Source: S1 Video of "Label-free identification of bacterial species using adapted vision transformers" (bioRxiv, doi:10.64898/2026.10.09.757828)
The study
The authors film clinical bacterial isolates in narrow microfluidic traps fed by flowing growth medium, and train deep learning models to name the species from the unstained phase-contrast time-lapses.

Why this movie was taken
It is an overview of the two evaluation datasets, with 60 traps side by side, labelled by species and isolate (EL numbers). Left, Blood dataset: E. coli (EL4876, EL4989, EL4987) and K. pneumoniae (EL4990, EL4991) recovered from spiked donor blood, already in the device for 60 min before imaging; one image per minute. Right, Clear medium dataset: E. coli (EL4668), K. pneumoniae (EL4669), E. faecalis (EL4825), S. aureus (EL4667) and E. cloacae (EL4822), precultured in Mueller-Hinton medium and imaged at 30 °C every 2 min. Phase contrast only, no fluorescent label; 100x oil objective, NA 1.45, unfiltered. Each side has its own clock: Blood runs 0 to 54 min and is then held, Clear medium 0 to 118 min. No scale bar; a cropped trap image is about 1.45 µm wide.

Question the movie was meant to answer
What do the cells of each species and isolate look like in the traps, how do they change over time, and how do species, isolates and sample conditions compare?

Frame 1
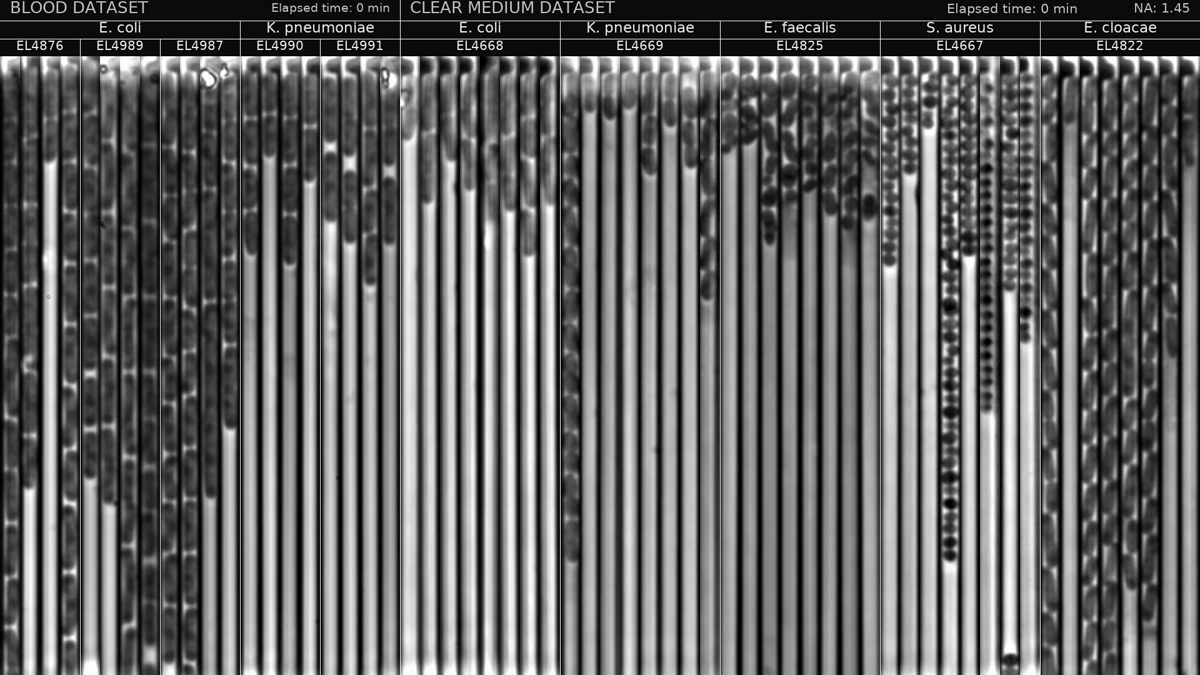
Each trap holds a small bacterial population fed by flowing medium, so cells can keep growing and dividing where they can be watched. In traps of this kind, a constriction usually retains the cells while medium passes. Here the cells are stacked against one end, and new growth should push the file toward the empty end. Contrast comes from refractive index, so dense cytoplasm looks dark, and the cues to identity are shape, packing, division pattern and growth rate.

At time zero the cell plans already differ. The *E. coli*, *K. pneumoniae* and *E. cloacae* cells are rods lying mostly end to end, with bright gaps where rounded poles meet; many *E. cloacae* rods sit obliquely, suggesting they are narrow relative to the trap. *E. faecalis* forms clustered ovoid cells, and *S. aureus* small spheres in single or staggered files, as expected for cocci that do not elongate into rods.

Blood-derived *E. coli* and *E. cloacae* fill much of most traps, whereas both blood *K. pneumoniae* isolates and clear-medium *E. coli* form short stacks. Most clear-medium *K. pneumoniae* traps hold only one to three or so cells, one holds a longer stack and one is nearly full. That spread probably reflects uneven loading, plus the blood samples' earlier 60 min in the device, so occupancy alone says nothing yet about growth rate.

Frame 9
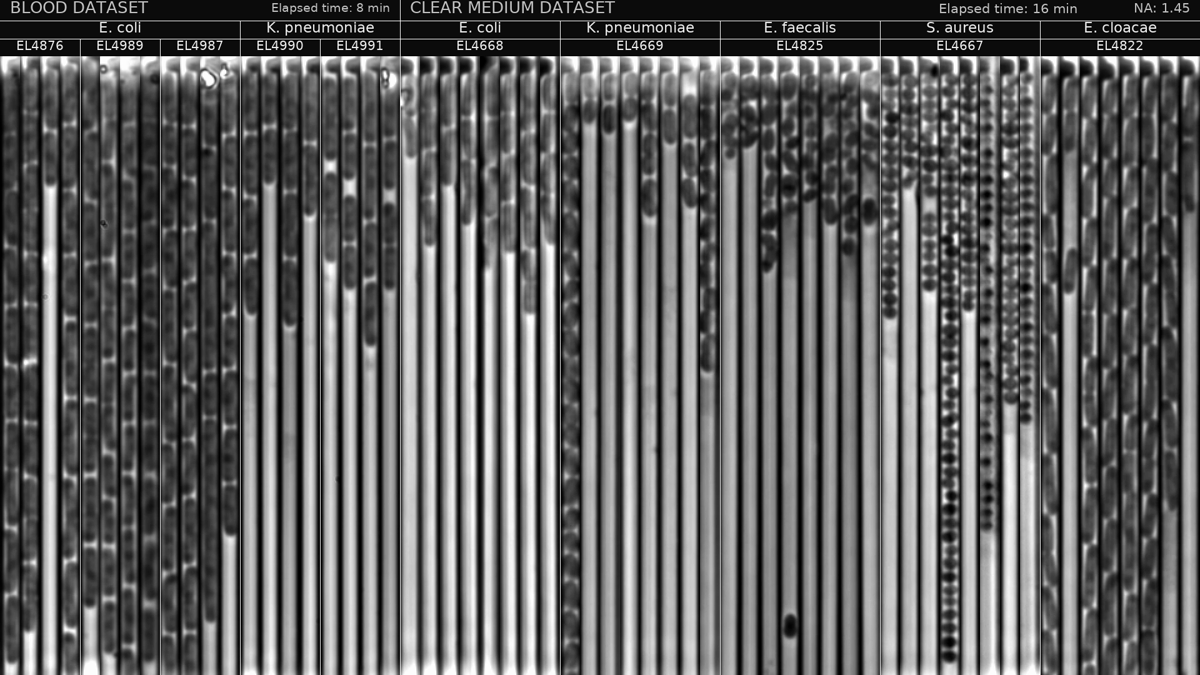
The bacteria are growing and dividing, and each file advances because every cell in it elongates and pushes its neighbours outward. Among blood *E. coli*, long files advance farther than short ones, as expected when extension adds up along the stack. New bright junctions within EL4987 rods mark septation, the daughter poles rounding as they part.

Both blood species lengthen by roughly 25–35% in 8 min, a doubling time near 20 min, with *K. pneumoniae* EL4991 at the slow end. Clear-medium *E. coli* needs 16 min to gain about 30%, about half that rate, and *K. pneumoniae* beside it gains little more, about 30–45%. Isolate, temperature, medium or the blood samples' earlier hour in the device could explain this. *E. cloacae* gains about half over the same 16 min, while *E. faecalis* clusters gain only about 3–16%.

Not all gain is growth. In one *S. aureus* trap cocci appear at the open end at 2 min and have joined the file by 4 min, too fast for division, so cells were swept in. An isolated *E. faecalis* pair and a lone *E. cloacae* rod, both first seen at 12 min well beyond the cells already there, are probably other arrivals.

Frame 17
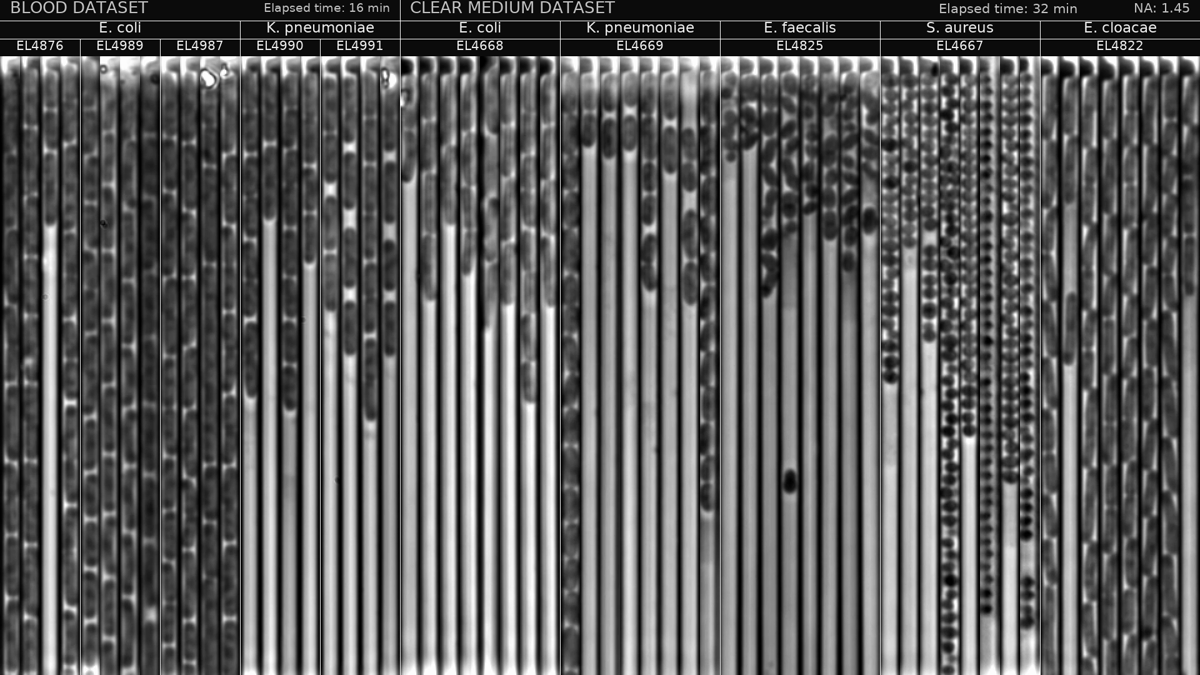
Blood rods keep a steady pace, while clear-medium *K. pneumoniae* is speeding up. Blood *K. pneumoniae* again lengthen by about 25–35% in 8 min, and the one blood *E. coli* file still ending in view gains slightly more. In the full *E. coli* traps the junctions keep spreading apart, giving a doubling time of about 18–20 min as growth pushes cells out of sight.

Under the shared clear-medium conditions, *K. pneumoniae* now gains roughly 45–55% in 16 min, against about a third for *E. coli* and half for *E. cloacae*. The gain exceeds that of the first 16 min, so this isolate was probably still recovering from loading or lag; isolate or species physiology must also contribute. New bright junctions between *Klebsiella* cells mark separating daughters, and one is opening into a clear gap. In another trap the whole *Klebsiella* file slides off the closed end, leaving empty space behind it, so its advance is not all growth. *E. faecalis* clusters again gain only about 1–14%.

The isolated *E. faecalis* pair drifts steadily toward its cluster, and a group of *S. aureus* enters from the open end, supporting late arrivals carried by flow. Another *S. aureus* file advances abruptly around 18–24 min, then slows. The same end cells lead it throughout, so it was pushed from within, probably by crowded cells rearranging, and not lengthened by arrivals.

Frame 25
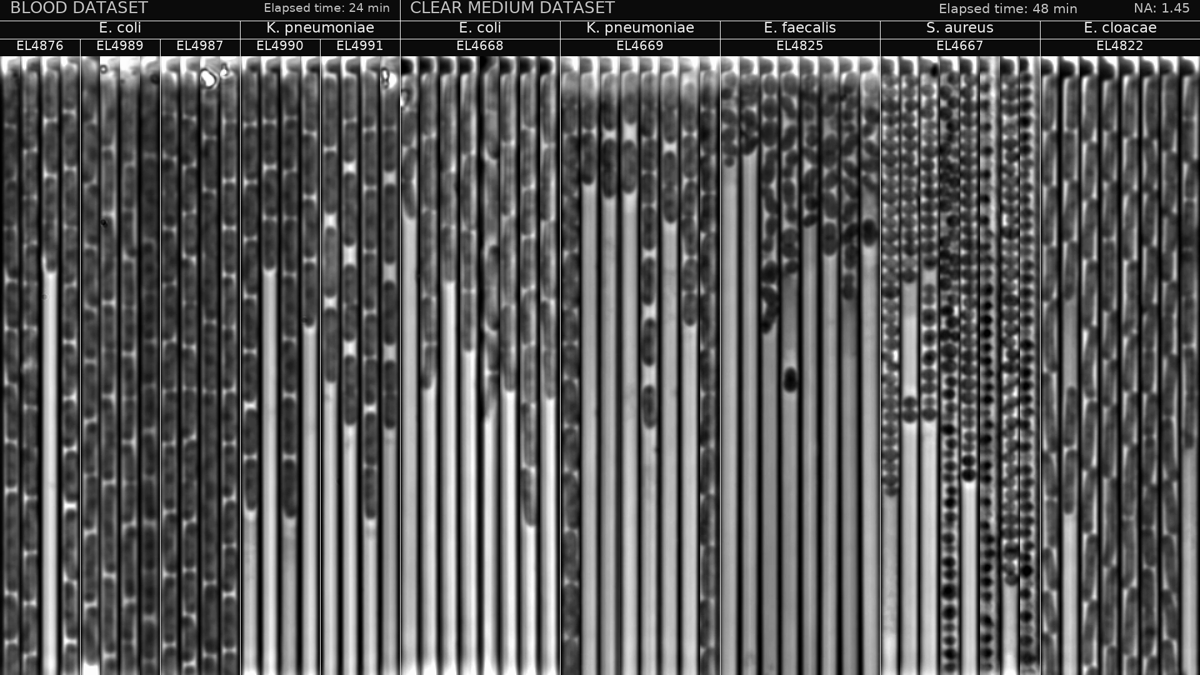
The blood rods keep growing near exponentially, with no sign yet of crowding or starvation. In 8 min, both blood *K. pneumoniae* isolates and the visible *E. coli* EL4876 file again lengthen by roughly 25–35%. Over 16 min in clear medium, *E. coli* gains slightly under 40%, *K. pneumoniae* about 50–65%, and an *E. cloacae* file about two thirds, all a little more than before. The *E. cloacae* rod that arrived earlier divides by 40 min while its neighbouring file carries it outward.

Several *K. pneumoniae* cells, especially EL4991, remain separated by clear gaps wider than ordinary pole junctions. The gaps move outward without closing, so growing cells push neighbours they do not visibly touch. Capsule, nearly invisible in phase contrast, or trapped fluid could transmit this force. In the trap where a clear-medium *Klebsiella* file had slid off the closed end, the file falls back against it between about 36 and 40 min, its outer end retreating although the cells are growing. Inward flow probably pressed it back.

Larger *E. faecalis* clusters lengthen only about 10–20%, so slow growth in this medium now rivals lag as an explanation. Their isolated pair is still drifting inward. A *S. aureus* pair appears abruptly beyond one file at 42 min, an arrival, whereas in another trap the four outer cells slide ahead and the file catches them within about 8 min. File length there still mixes division with arrivals and rearrangement.

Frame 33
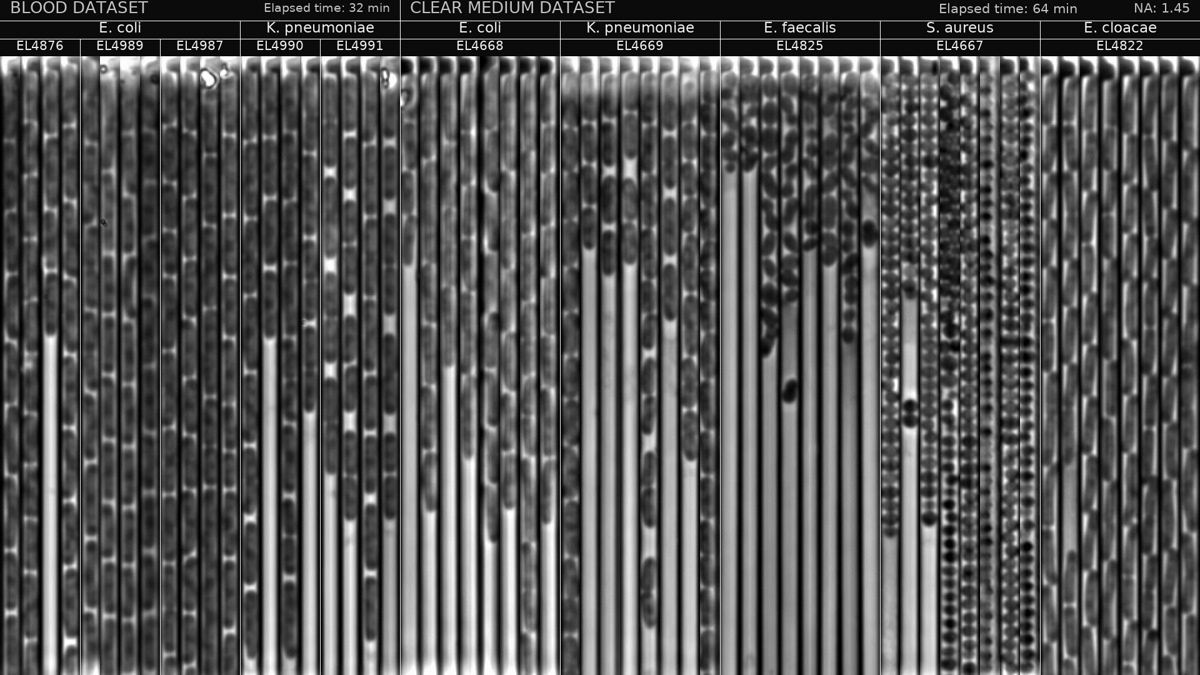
Rods keep growing near exponentially, but the isolates are separating. In 8 min, blood *E. coli* EL4876 and *K. pneumoniae* EL4990 lengthen by about a third and EL4991 by just over a quarter. EL4991's gaps do not explain the difference: they lengthen at least as fast as the file, so its cells themselves elongate more slowly. Over 16 min, clear-medium *E. coli* again gains just under 40%. *K. pneumoniae* now gains about 55–65%, continuing its acceleration over the past hour, and new bright junctions show its terminal rods dividing.

One *E. cloacae* file lengthens by roughly 65%, among the fastest clear-medium growth. It carries a detached pair of rods, which divide again around 56–60 min, outward across an almost unchanged gap. Since these are descendants of a late arrival, the gap favours trapped fluid transmitting the push, without requiring capsule.

*E. faecalis* clusters still expand little, though one gains about 20%. Their isolated pair has stopped drifting inward and shifts slightly outward, possibly displaced by fluid as the cluster below it grows. One *S. aureus* file advances steadily, then fills its trap between 62 and 64 min. Its outer cells shift together by about four cell widths, so crowded cells nearer the closed end probably sprang into a longer arrangement.

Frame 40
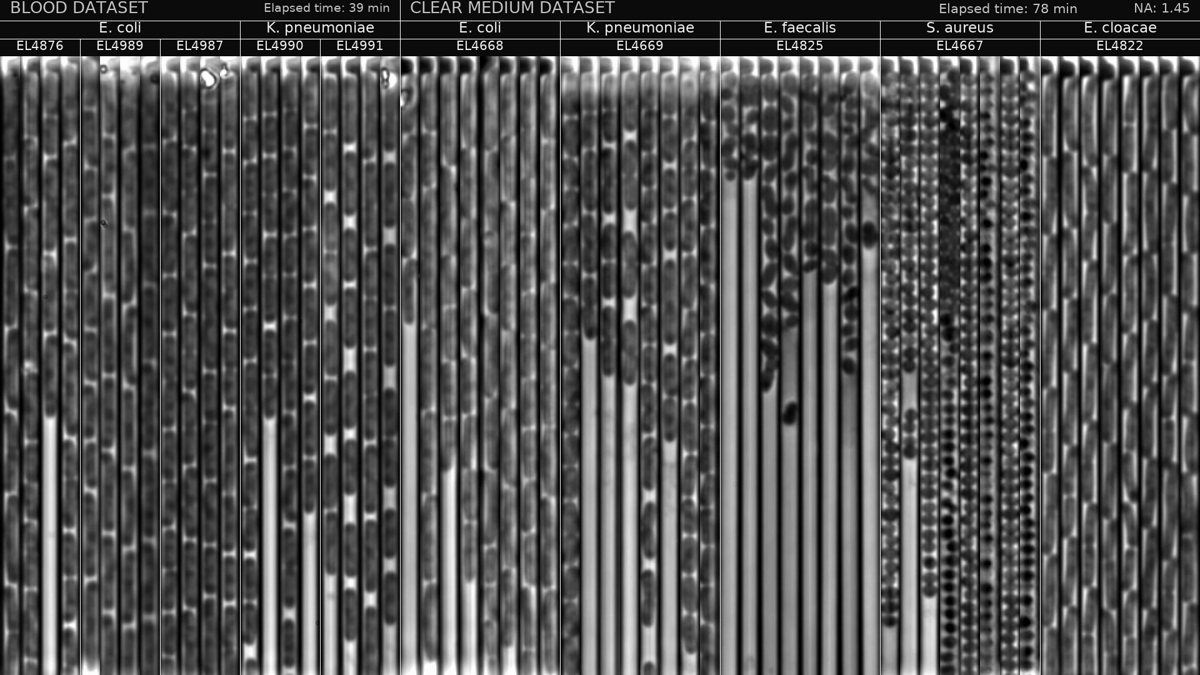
The rods keep dividing at constant rates with no sign of crowding or starvation. In 7 min, blood *E. coli* EL4876 and *K. pneumoniae* EL4990 lengthen by about 30%, EL4991 by about 25%. Over 14 min in clear medium, *E. coli* gains about a third and *K. pneumoniae* about 50–60%. Allowing for the shorter interval, neither has changed much, so the earlier *Klebsiella* acceleration has levelled off at a doubling time near 23 min. *E. cloacae* has filled its last visible gap, but the spreading of its junctions still shows doubling in about 21 min.

In some clear-medium *K. pneumoniae* traps, junctions between recently divided cells widen into clear gaps. Pole rounding, inflow of medium or secreted capsule could each do this.

*E. faecalis* clusters mostly gain about 10–13%. The isolated pair moves outward as its cluster advances, strengthening the displaced-fluid explanation. Two *S. aureus* files advance fairly steadily by 15–20%, consistent with division. A third closes most of the gap to its detached pair, which divides into four cells between about 74 and 78 min. That is direct evidence of division, roughly 35 min after the pair arrived.

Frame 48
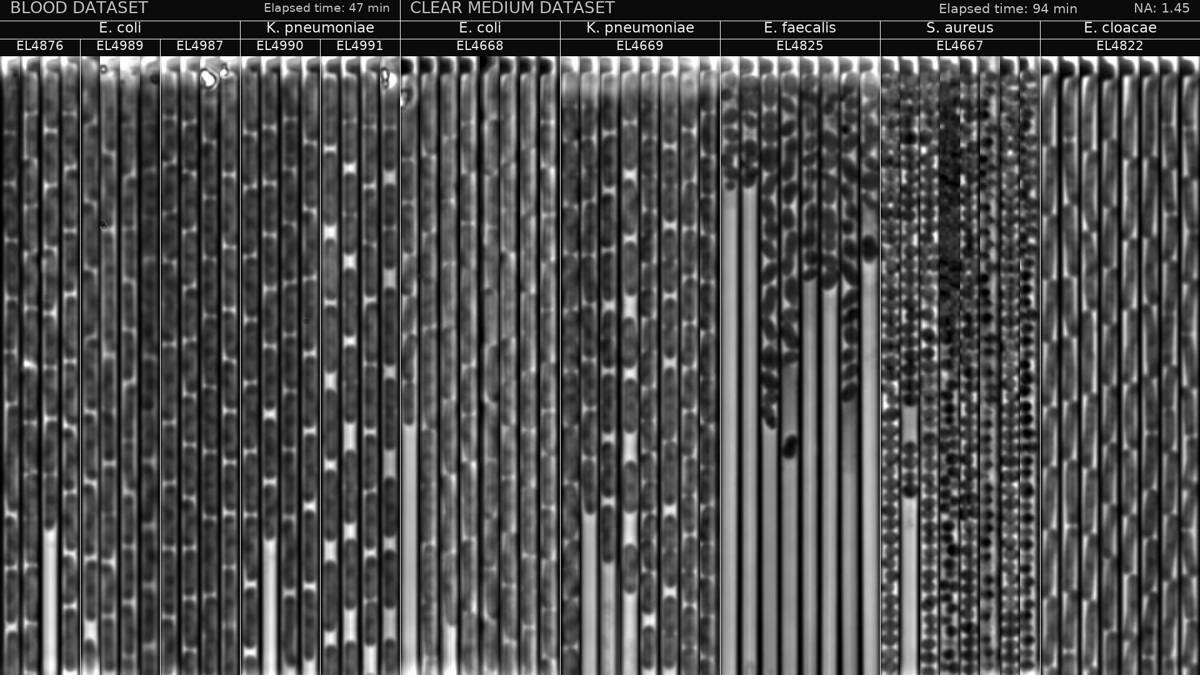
The rods are still growing exponentially, so flow through the packed traps is evidently keeping them fed. In 8 min, blood *E. coli* EL4876 and *K. pneumoniae* EL4990 gain about a third, a doubling time of roughly 19 min. Over 16 min in clear medium, *E. coli* gains about 40% (near 33 min) and two *K. pneumoniae* files gain 60–65% (near 22 min); junctions in the full *E. cloacae* traps spread at a rate giving about 21 min. The two *Klebsiella* sets therefore grow at similar rates, whereas the *E. coli* sets differ strongly; isolate and sample condition change together, so neither can be credited. A third *Klebsiella* file advances further, but clear gaps inflate its length.

*E. faecalis* clusters gain only about 3–14%. With no acceleration after 94 min, slow growth looks likelier than a short lag. The isolated pair keeps moving outward ahead of its cluster.

One *S. aureus* file gains about 10% and carries its detached group outward across a persistent gap, again suggesting push through trapped fluid. Two others fill abruptly: their outer cells are displaced together while the cells nearest the closed end hardly move, so the push comes from sudden rearrangement within the file, and arrivals are not needed.

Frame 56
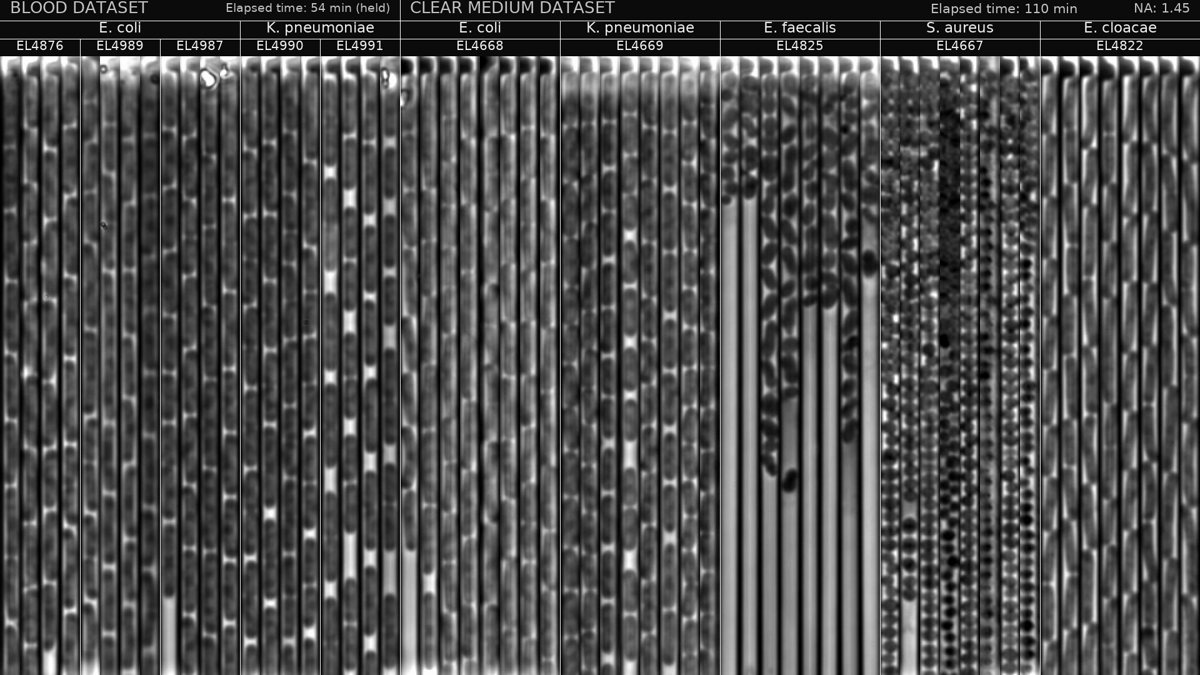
Most growth continues unchanged, but some cells now move by slipping rather than growing. In 7 min, blood *E. coli* EL4876 gains about 26%, and blood *K. pneumoniae* EL4990 fills its last visible gap. Over 16 min, clear-medium *E. coli* gains about 36%. Clear-medium *K. pneumoniae* file ends advance out of view, after about 20% growth in 6 min in the best-measured file. *E. faecalis* clusters gain about 7–13%, still without acceleration.

Between 53 and 54 min one EL4987 file loses its outer cells, leaving the end empty; growth alone cannot empty a trap. In the same minute all four EL4991 files stretch by about 6–12%, instead of their usual 3%, mostly because their clear gaps widen together, while other blood files advance as before. A brief change in flow or pressure probably pulled loosely held cells outward. The gaps are therefore easily stretched, which fits fluid or a soft matrix better than a rigid spacer.

A clear gap also opens abruptly in a clear-medium *E. coli* file at 108 min, so such gaps are not unique to *Klebsiella*, which weakens capsule as a necessary explanation. One *S. aureus* detached group stays nearly still for about 10 min, then jumps outward within 4 min as the file behind it advances. Jammed cocci suddenly rearranging could explain this.

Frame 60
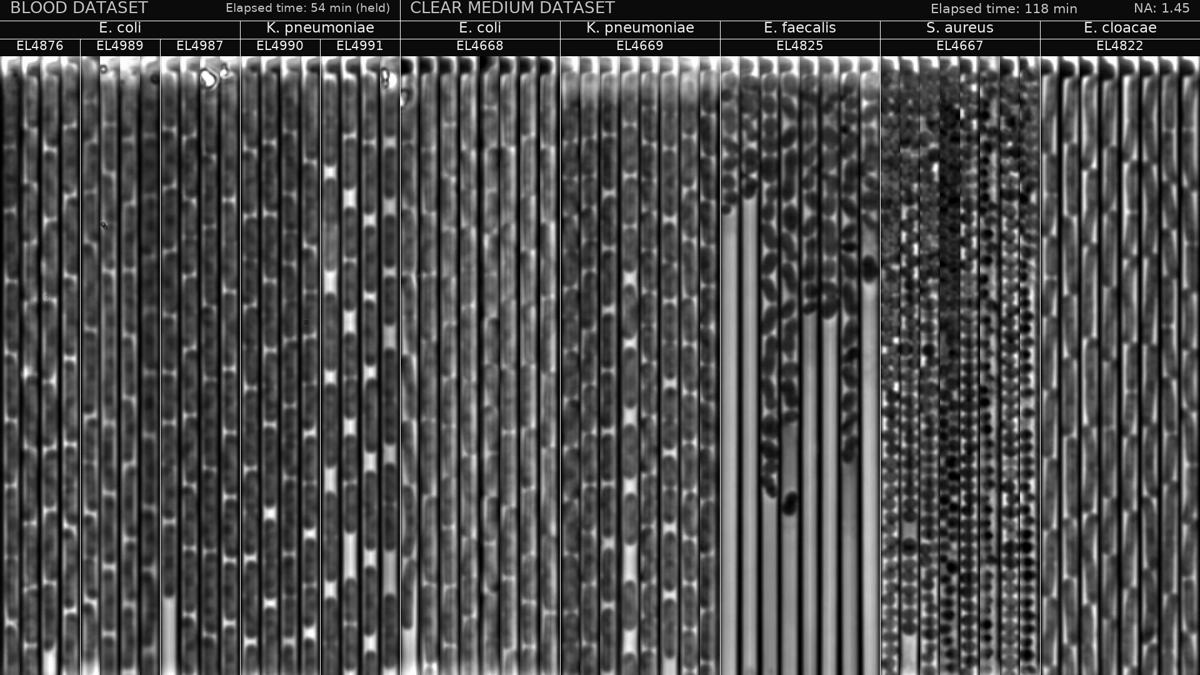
The clear-medium bacteria keep their earlier growth rates to the end; the blood side is held at 54 min and adds nothing. In 8 min, the last *E. coli* file ending in view lengthens by about 16%, a doubling time near 36 min. *K. pneumoniae* file ends are out of view, but in one trap a gap between cells moves about 28% farther from the closed end. That implies doubling near 22 min, so the rate difference between these isolates persists in full traps. *E. cloacae* remains packed with oblique, overlapping rods, yet its junctions keep moving apart outward at a rate giving doubling in about 21–22 min, so crowding has not slowed it.

The abrupt *E. coli* gap shrinks to an ordinary junction within 2 min, mostly because the inner cells advance while the outer cell hardly moves. Trapped fluid probably leaked past, whereas the widest *Klebsiella* gap persists as it moves outward.

*E. faecalis* clusters gain at most about 9%, and their isolated pair still advances ahead of its cluster. One *S. aureus* file and its detached group extend fairly steadily by about 7%, consistent with slow division.

